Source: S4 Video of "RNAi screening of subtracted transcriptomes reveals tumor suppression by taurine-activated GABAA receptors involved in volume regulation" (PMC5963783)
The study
The authors screen shRNA libraries in mouse embryonic fibroblasts (MEFs) for genes that restrain growth without anchorage. Following up on some hits, they test whether taurine acts on MEFs through GABA A receptors (ligand-gated chloride channels), and whether this affects cell shape, volume and proliferation.

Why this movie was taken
It belongs to a set of time-lapse recordings of MEFs under different treatments. Here attached DKO MEFs (lacking Rb and p107, without RAS V12) are exposed to taurine together with Gabazine, a general GABA A receptor antagonist (500 µM and 10 µM in the figure legend; the methods print mM). Cells sit on poly-D-lysine-coated glass under continuous perfusion. Green is calcein-AM, a dye filling the cytosol. Single fluorescence panel. The methods give one image every 25 s; 121 frames would then span about 50 min, if every image was kept. No clock or scale bar is visible in the frames supplied, and the frame at which the drugs arrive is not stated.

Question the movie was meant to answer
What, if anything, happens to the shape of the cells and the distribution of the dye during exposure to taurine plus Gabazine?

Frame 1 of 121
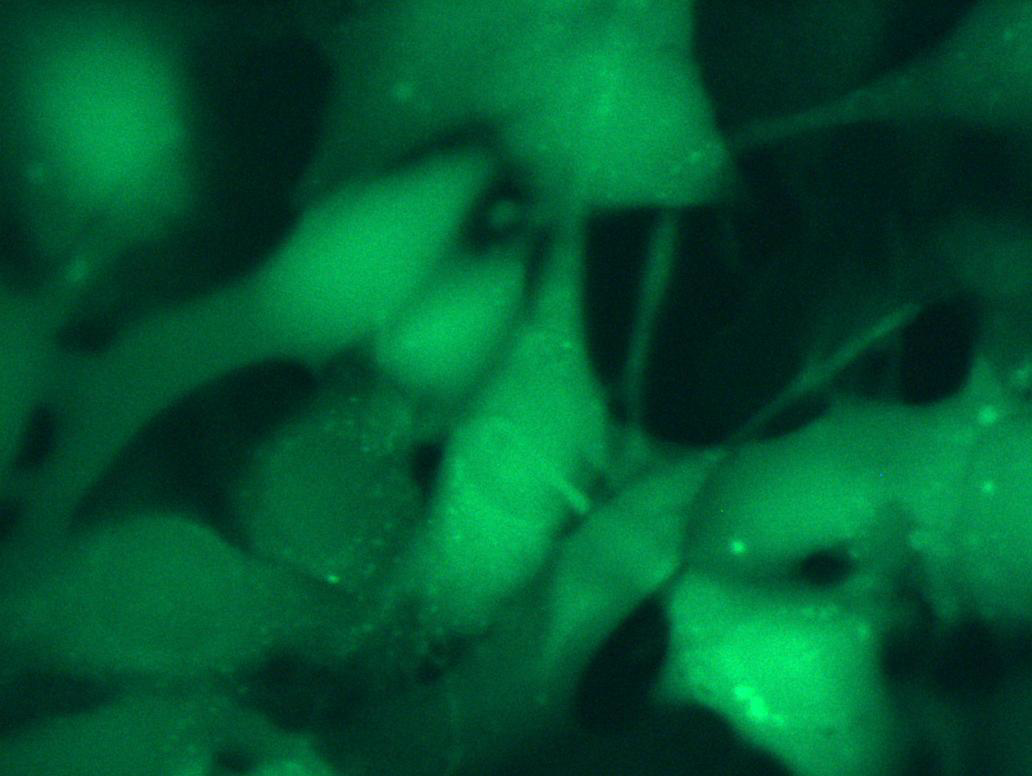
These attached fibroblasts are alive with intact membranes: their esterases have cleaved calcein-AM, and the charged product stays trapped in the cytosol. The cells are spread and closely packed, with tapered bodies, gaps of bare substrate between them, and thin processes bridging the gaps. Dye fills most bodies fairly evenly, without an obvious nuclear void, as expected for a small molecule that passes nuclear pores. Brightness differs from cell to cell, probably through loading, esterase activity and thickness, so each cell is best compared with itself. One dim, flat cell shows a rounded, probably nuclear, outline ringed by bright puncta; these and the puncta elsewhere may be vesicles that have sequestered dye.

A fibroblast holds its volume by balancing ions, osmolytes and water, and its shape through adhesion and cortical tension. Taurine can open GABA A receptors, and the resulting chloride flux, whose direction depends on voltage and the chloride gradient, could draw water with it and alter shape. Taurine is also an osmolyte that cells import. Gabazine blocks the GABA site, so if taurine works through these receptors, the cells should stay spread and evenly filled; a change would suggest incomplete block or another route. I see no widespread rounding or blebbing yet, but whether the drugs have arrived is unknown.

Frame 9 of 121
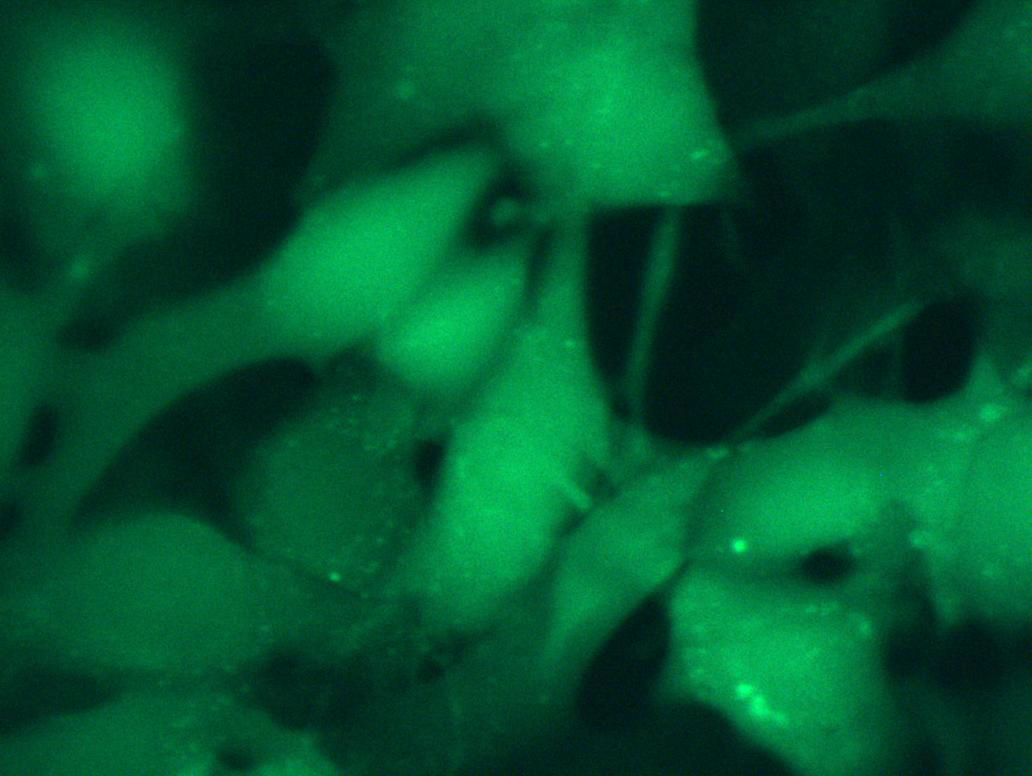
The cell layer holds its shape over this interval (about 3 min if every image was kept). Cell bodies stay spread, the gaps between them keep their outlines, and the thin processes still span the gaps, so adhesion and cortical tension look undisturbed, with no rounding, blebbing or clear swelling.

The clearest change is in the brightest cell, which loses about a quarter of its diffuse calcein, fastest at the start and then more slowly, while its outline barely moves. Its bright puncta persist and now stand out, which fits dye enclosed in vesicles being retained while cytosolic dye falls. Uniform bleaching would not single out one cell, and dilution by swelling is unlikely without visible expansion, although thickness cannot be measured here. The cell is probably losing dye by leak or anion efflux, or through gap junctions, which pass calcein between mouse embryonic fibroblasts (PMC5358335). Several other cells brighten by about 5 to 6%, but cells that do not touch it brighten as much as one that does, so continued esterase cleavage or a small focus change explains the gain better than dye received from it.

One bright punctum in a cell at the right vanishes within a single step, between frames 6 and 7, which could be a dye-filled vesicle rupturing or fusing. With drug arrival unknown, neither change can be assigned to taurine or Gabazine.

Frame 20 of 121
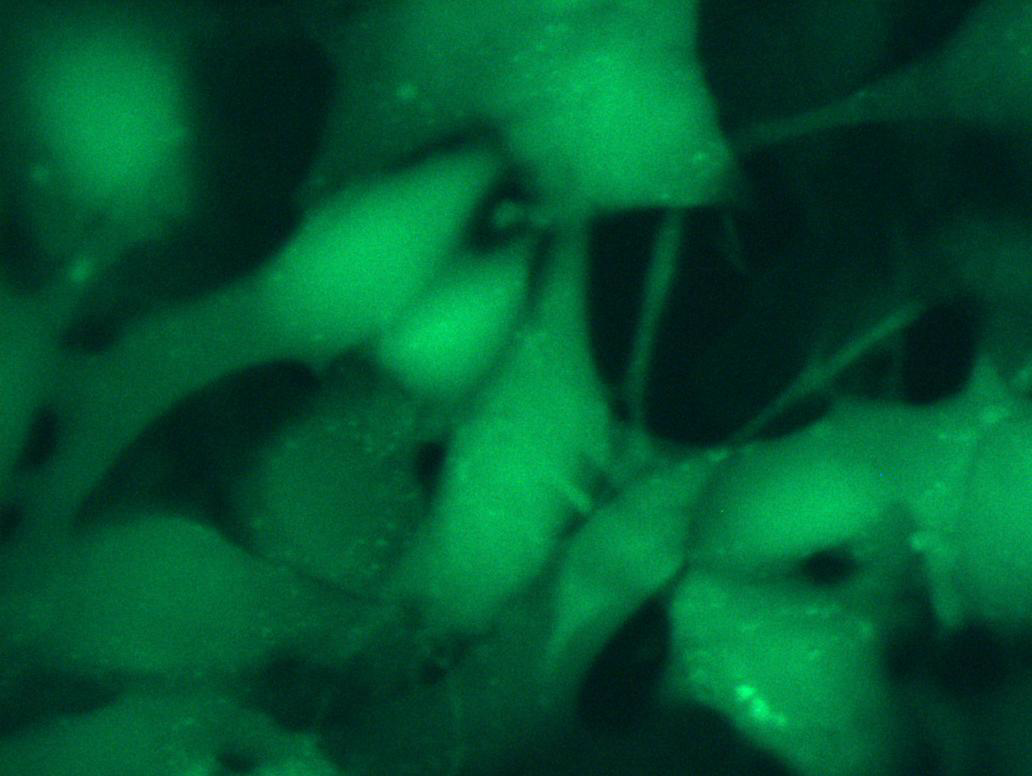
The fibroblasts keep their outlines and attachment through this interval (about 4 to 5 min if every image was kept). The bodies stay spread, gaps do not widen or close, and thin processes still bridge them, so there is no sign of net water movement large enough to round or visibly swell the cells. Dye loss continues in the punctate cell at a slower pace, about 9% here, and the large tapered cell in the middle of the group dims by about 4%, while several other cells brighten slightly. A loss that slows and stays in particular cells fits local efflux or leak better than a general failure of membranes, though focus could contribute to the smaller change.

Puncta disappear one at a time. A bright one at the edge of a cell above the punctate cell holds steady to frame 14 and is gone at frame 15; another beside the dim, flat cell holds to frame 19 and is gone at frame 20. Each goes in one step, at a different time, while its host keeps its shape, which fits single vesicles rupturing or fusing, perhaps stressed by the excitation light, better than a shared focus change. Attached fragments washed off by the perfusion remain possible. A short finger-like structure on the cells at the right also becomes brighter, through dye entry, a thickening fold or focus.

The steady shapes would fit an effective Gabazine block, but equally drugs not yet arrived, or no taurine response.

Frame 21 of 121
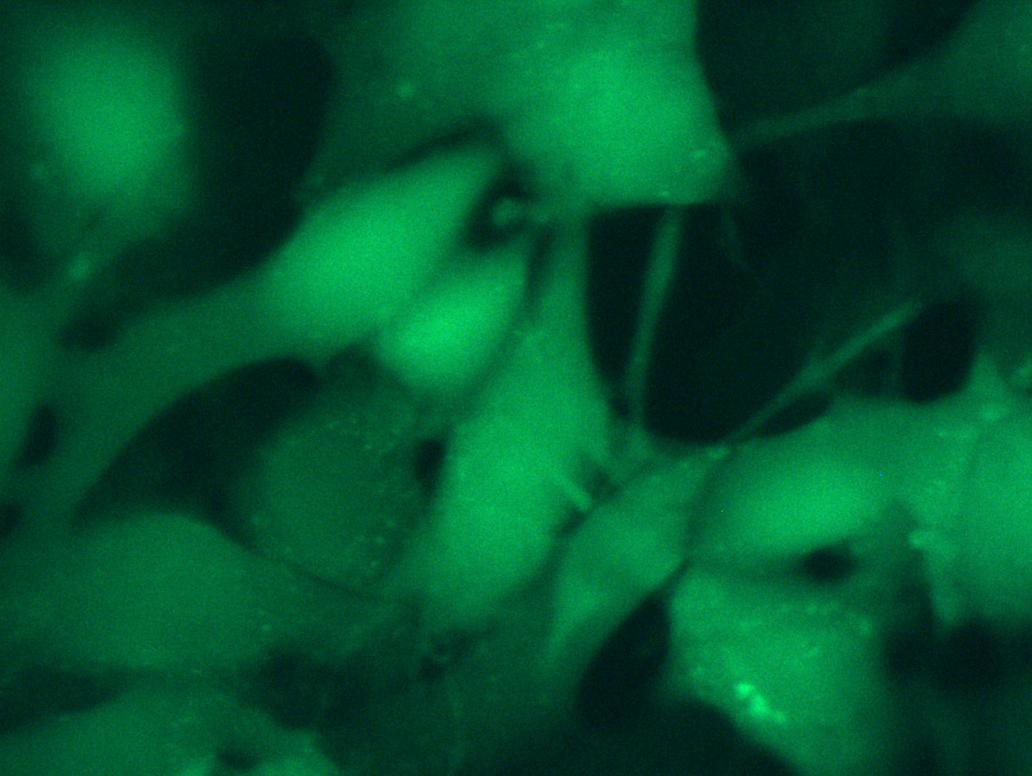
The fibroblasts hold their shape and attachment across this single step (about 25 s if every image was kept). Cell bodies, the gaps between them and the thin bridging processes keep their outlines, with no swelling, rounding or blebbing.

Nearly every cell dims by about 2 to 3% at once, including cells that do not touch, and the whole field shifts slightly. Dye leaving separate cells would not be synchronised like this, so a small change in illumination or focus explains it better than leak. The punctate cell dims only about as much as the others and keeps its bright cluster of probable vesicles, so this step gives no sign of a new loss there.

So short a step can exclude only an abrupt volume change. A slower chloride- or taurine-driven shift in water could still be too small to see, and with drug arrival unknown, this stability does not yet show that Gabazine is blocking a taurine response.

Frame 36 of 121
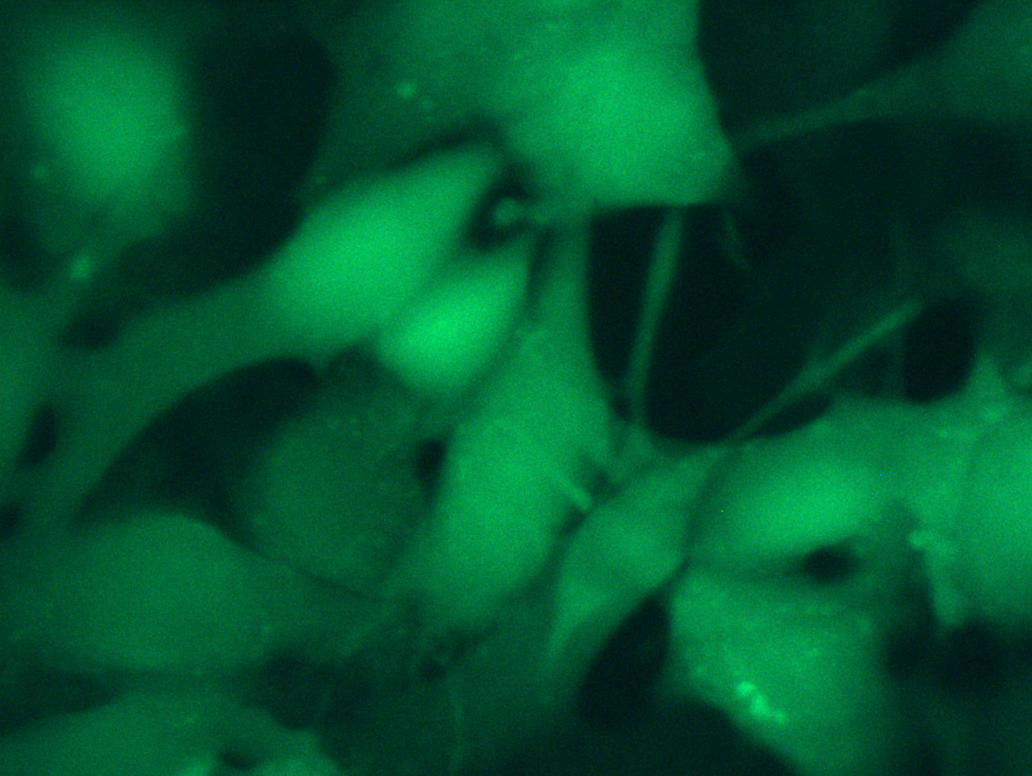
The fibroblasts keep their outlines and attachment over this longer interval (about 6 min if every image was kept). Bodies stay spread, bare gaps keep their shapes, and the thin processes still span them without beading or retracting. Any water movement driven by chloride or taurine is therefore either small, balanced by the cells' own volume regulation, or confined to cell height, which this view cannot measure.

Most calcein remains trapped in the cytosol. The large tapered cell in the middle of the group dims by about 4 to 5% while the small spindle-shaped cell beside it brightens by about as much. Bleaching would push both the same way, so the tapered cell is probably losing dye slowly, unless a focus shift favours one cell over the other. The punctate cell loses about 4% more and keeps its bright cluster of probable vesicles. Puncta around the dim, flat cell become fainter, a few of them vanishing singly, while some in the upper cells sharpen, so vesicle loss and a small focus shift may both be at work. The finger-like structure at the right is now distinct, but its tip stays where it was.

The continued stability of shape is compatible with Gabazine block, but without the drug-arrival time it cannot demonstrate it.

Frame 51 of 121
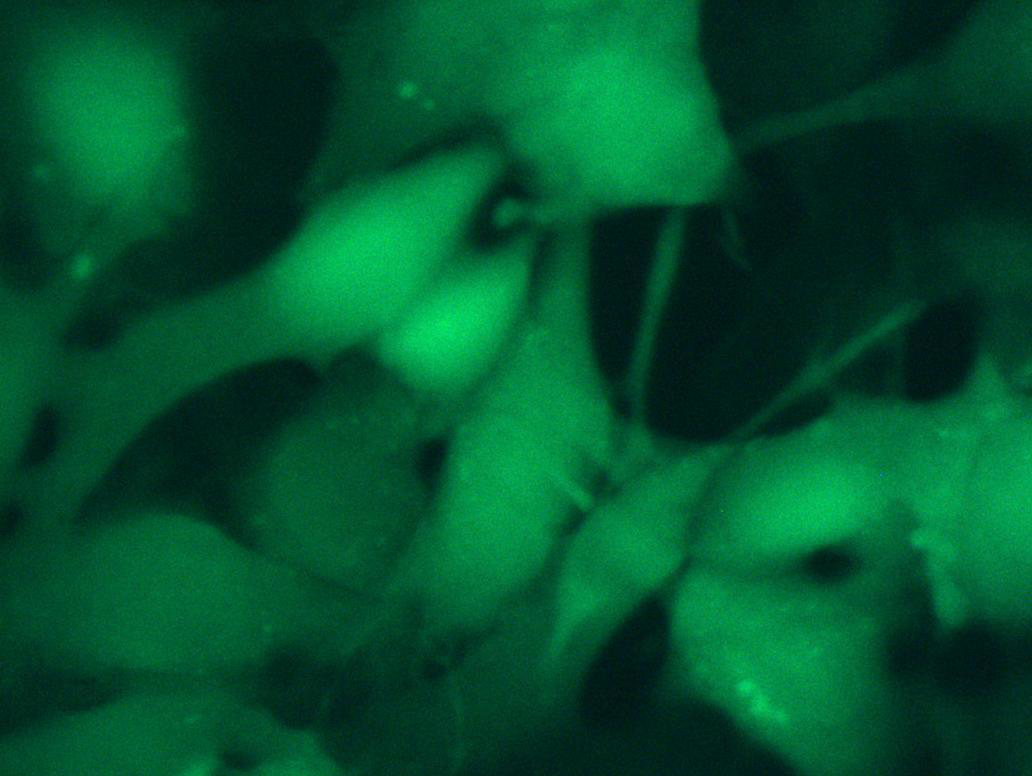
The fibroblasts again hold their outlines and adhesion for about 6 min (if every image was kept). Cell bodies stay spread without blebbing or rounding, and the thin processes stay continuous across the gaps. Even the short bridge between the large tapered cell and its neighbour keeps its length and position, so neither cell is visibly contracting away from the other. This suggests that pump-leak balance and cortical tension are keeping pace with any ion or taurine entry, although changes in cell height would be missed.

The tapered cell dims by about another 3% while the adjacent spindle-shaped cell brightens by about 2%, so its slow decline continues and is not shared by its neighbour. Gradual dye efflux would do this, and a creeping focus change could add to it. The punctate cell loses dye at a similar slow rate, and its vesicle cluster softens. Puncta in the upper cells hold or sharpen, which fits focus drift more than general vesicle rupture.

The longer stability makes a slow, progressive shape response less likely so far, but it does not separate Gabazine block from drugs not yet arrived or a lack of taurine response.

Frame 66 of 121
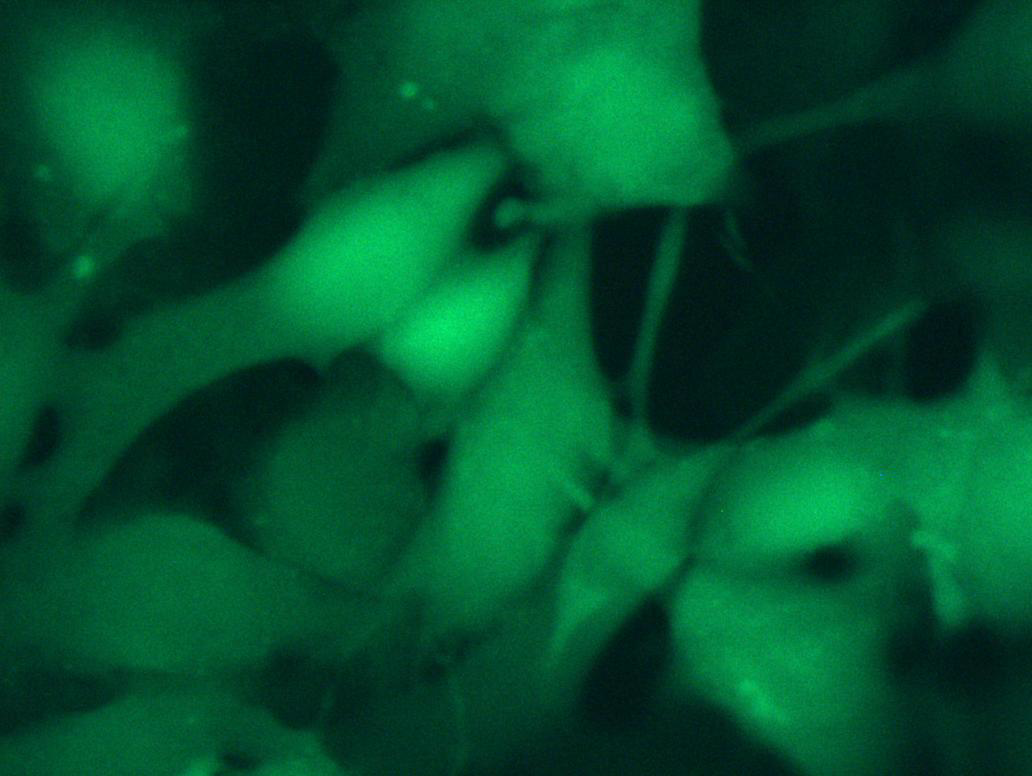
The fibroblasts keep their outlines and attachment for another 6 min or so (if every image was kept). The bridging processes neither bead nor retract, again giving no sign of a large water shift or cortical contraction. The tapered cell loses a further 3% or so of its signal while the spindle-shaped cell holds, so the slow, one-sided decline goes on without any change of border. That is far too gradual for membrane rupture and probably reflects dye efflux, with some contribution from focus possible.

The punctate cell's probable vesicles end as a softer patch, blurring unevenly over several minutes while its diffuse dye falls only about 2%. With puncta in the upper cells sharpening at the end, this fits focus shift or vesicle movement better than rupture. The dim, flat cell shows a slightly clearer rounded margin below the spindle-shaped cell, possibly a small local protrusion, though focus could also explain it.

The layer has now kept its shape past the movie's midpoint, as expected if Gabazine blocks a taurine response, but drug arrival remains unknown here.

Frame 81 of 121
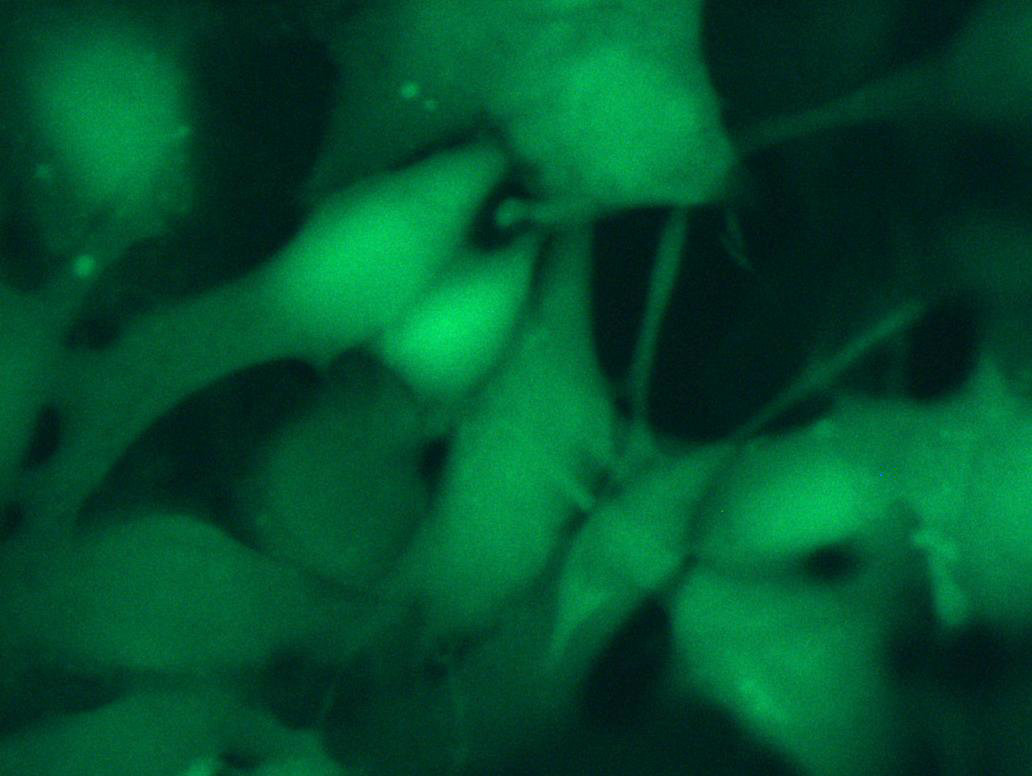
The fibroblasts hold their volume, attachment and cytosolic calcein for another 6 min or so (if every image was kept). The broad upper cell offers a sensitive local check: its short, knob-ended process and the thin strand running down to the cells below have little volume of their own, yet neither swells, beads, shortens nor retracts. Membrane tension and local water balance therefore probably remain steady.

The upper cell and several others end marginally dimmer without changing outline, which fits mild bleaching or slow dye loss better than dilution by swelling. The rounded margin of the dim, flat cell has not advanced, which weakens the earlier suggestion of a protrusion.

This continued stability is what an effective Gabazine block would predict, but it still cannot distinguish block from an absent taurine response or late drug arrival.

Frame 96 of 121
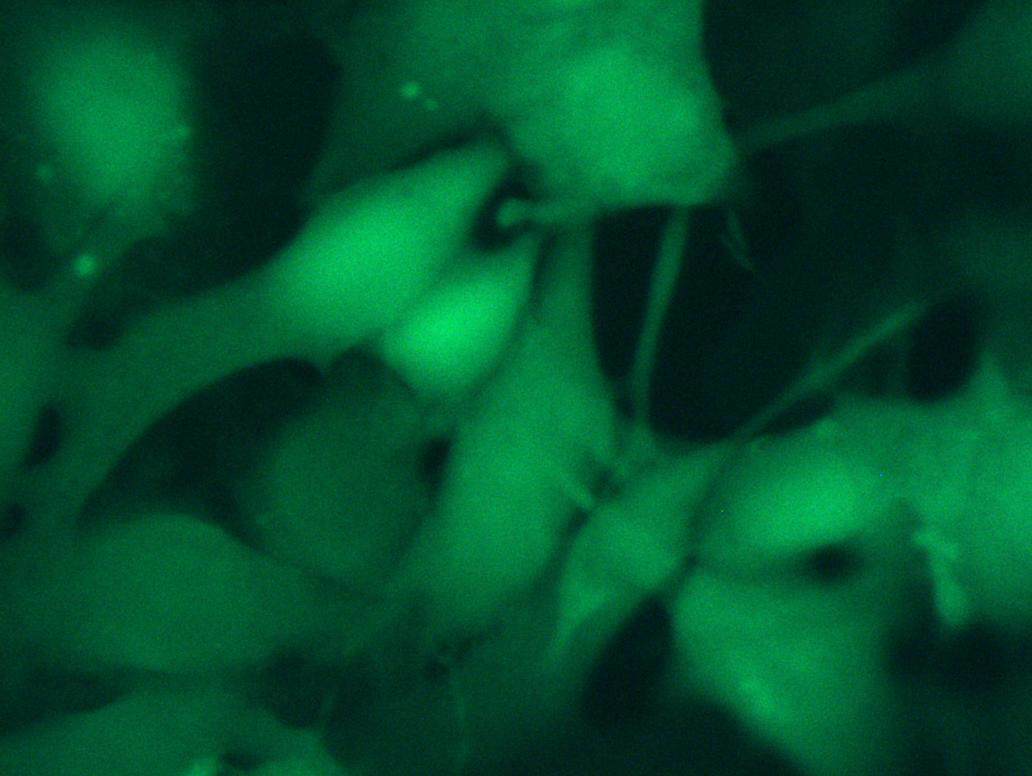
The fibroblasts show no visible change in outline or attachment over another 6 min or so (if every image was kept). The narrow cleft between the tapered and spindle-shaped cells, and the small pocket around the upper cell's knob-ended process, are sensitive gauges: swelling should close them and shrinkage should widen them, yet both keep their width. The spindle-shaped cell is still the brightest. All cells now dim together by about 2 to 4%, as expected from mild bleaching, and the puncta in the upper cells hold their contrast, so neither dye release nor focus changes much here.

The cells are also strikingly immobile, with no edge clearly advancing or retracting. Such quiet need not mean that they resist reshaping. In the paper's taurine-alone recording, cells of the same genotype sit just as still for about 95 frames and then form large, dye-filled blebs. That comparison also limits what the present frames can show: if treatment was timed alike, a taurine response would only just be due, so stability up to now is not evidence of block.

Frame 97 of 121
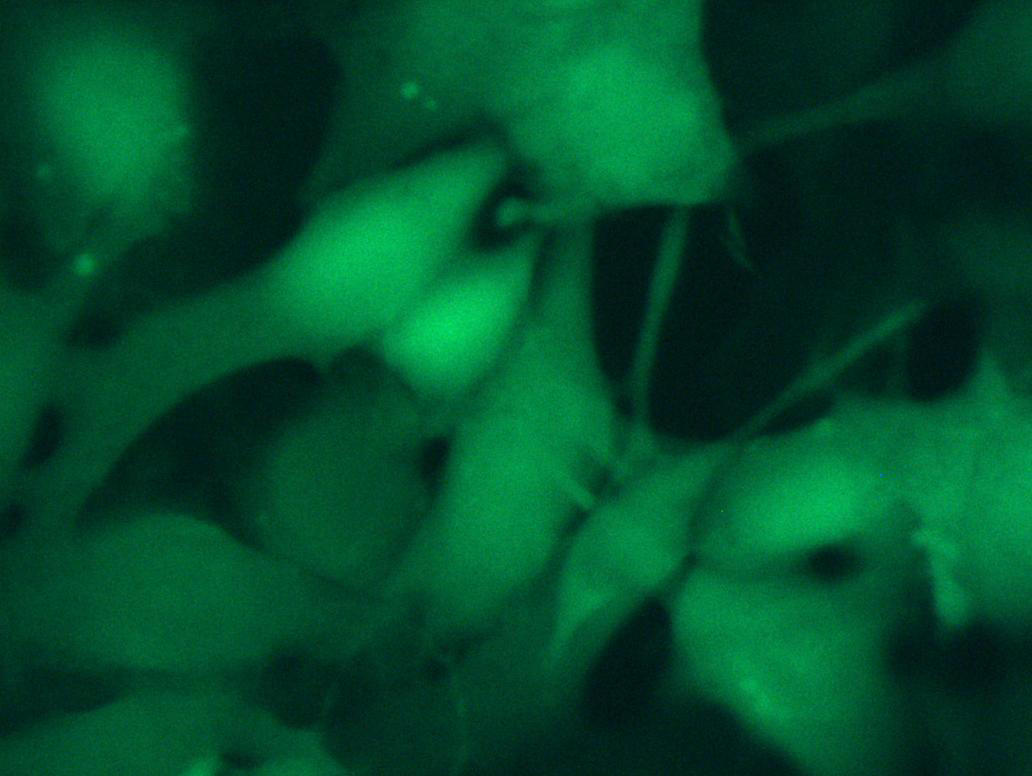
The fibroblasts keep their outlines and attachment across this single step (about 25 s if every image was kept). The cleft between the tapered and spindle-shaped cells and the pocket around the knob-ended process keep their width, and the bridging strands stay taut and continuous, so no cell swells, shrinks or pulls away abruptly.

Nearly every cell dims by about 3% at once, in cells that touch and cells that do not, while fine strands among the lower flat cells become slightly clearer. A simultaneous drop without any moved edge fits a small change in illumination or focus better than dye loss, and the clearer strands do not show new growth.

The step rules out only a sudden response, but such a response is what the same kind of cells show elsewhere: in the paper's taurine-alone recording, a bleb erupts within one or two images near this point in the series. Nothing comparable appears here. The frames at which drugs arrived are not known for either recording, so one quiet step cannot establish a block.

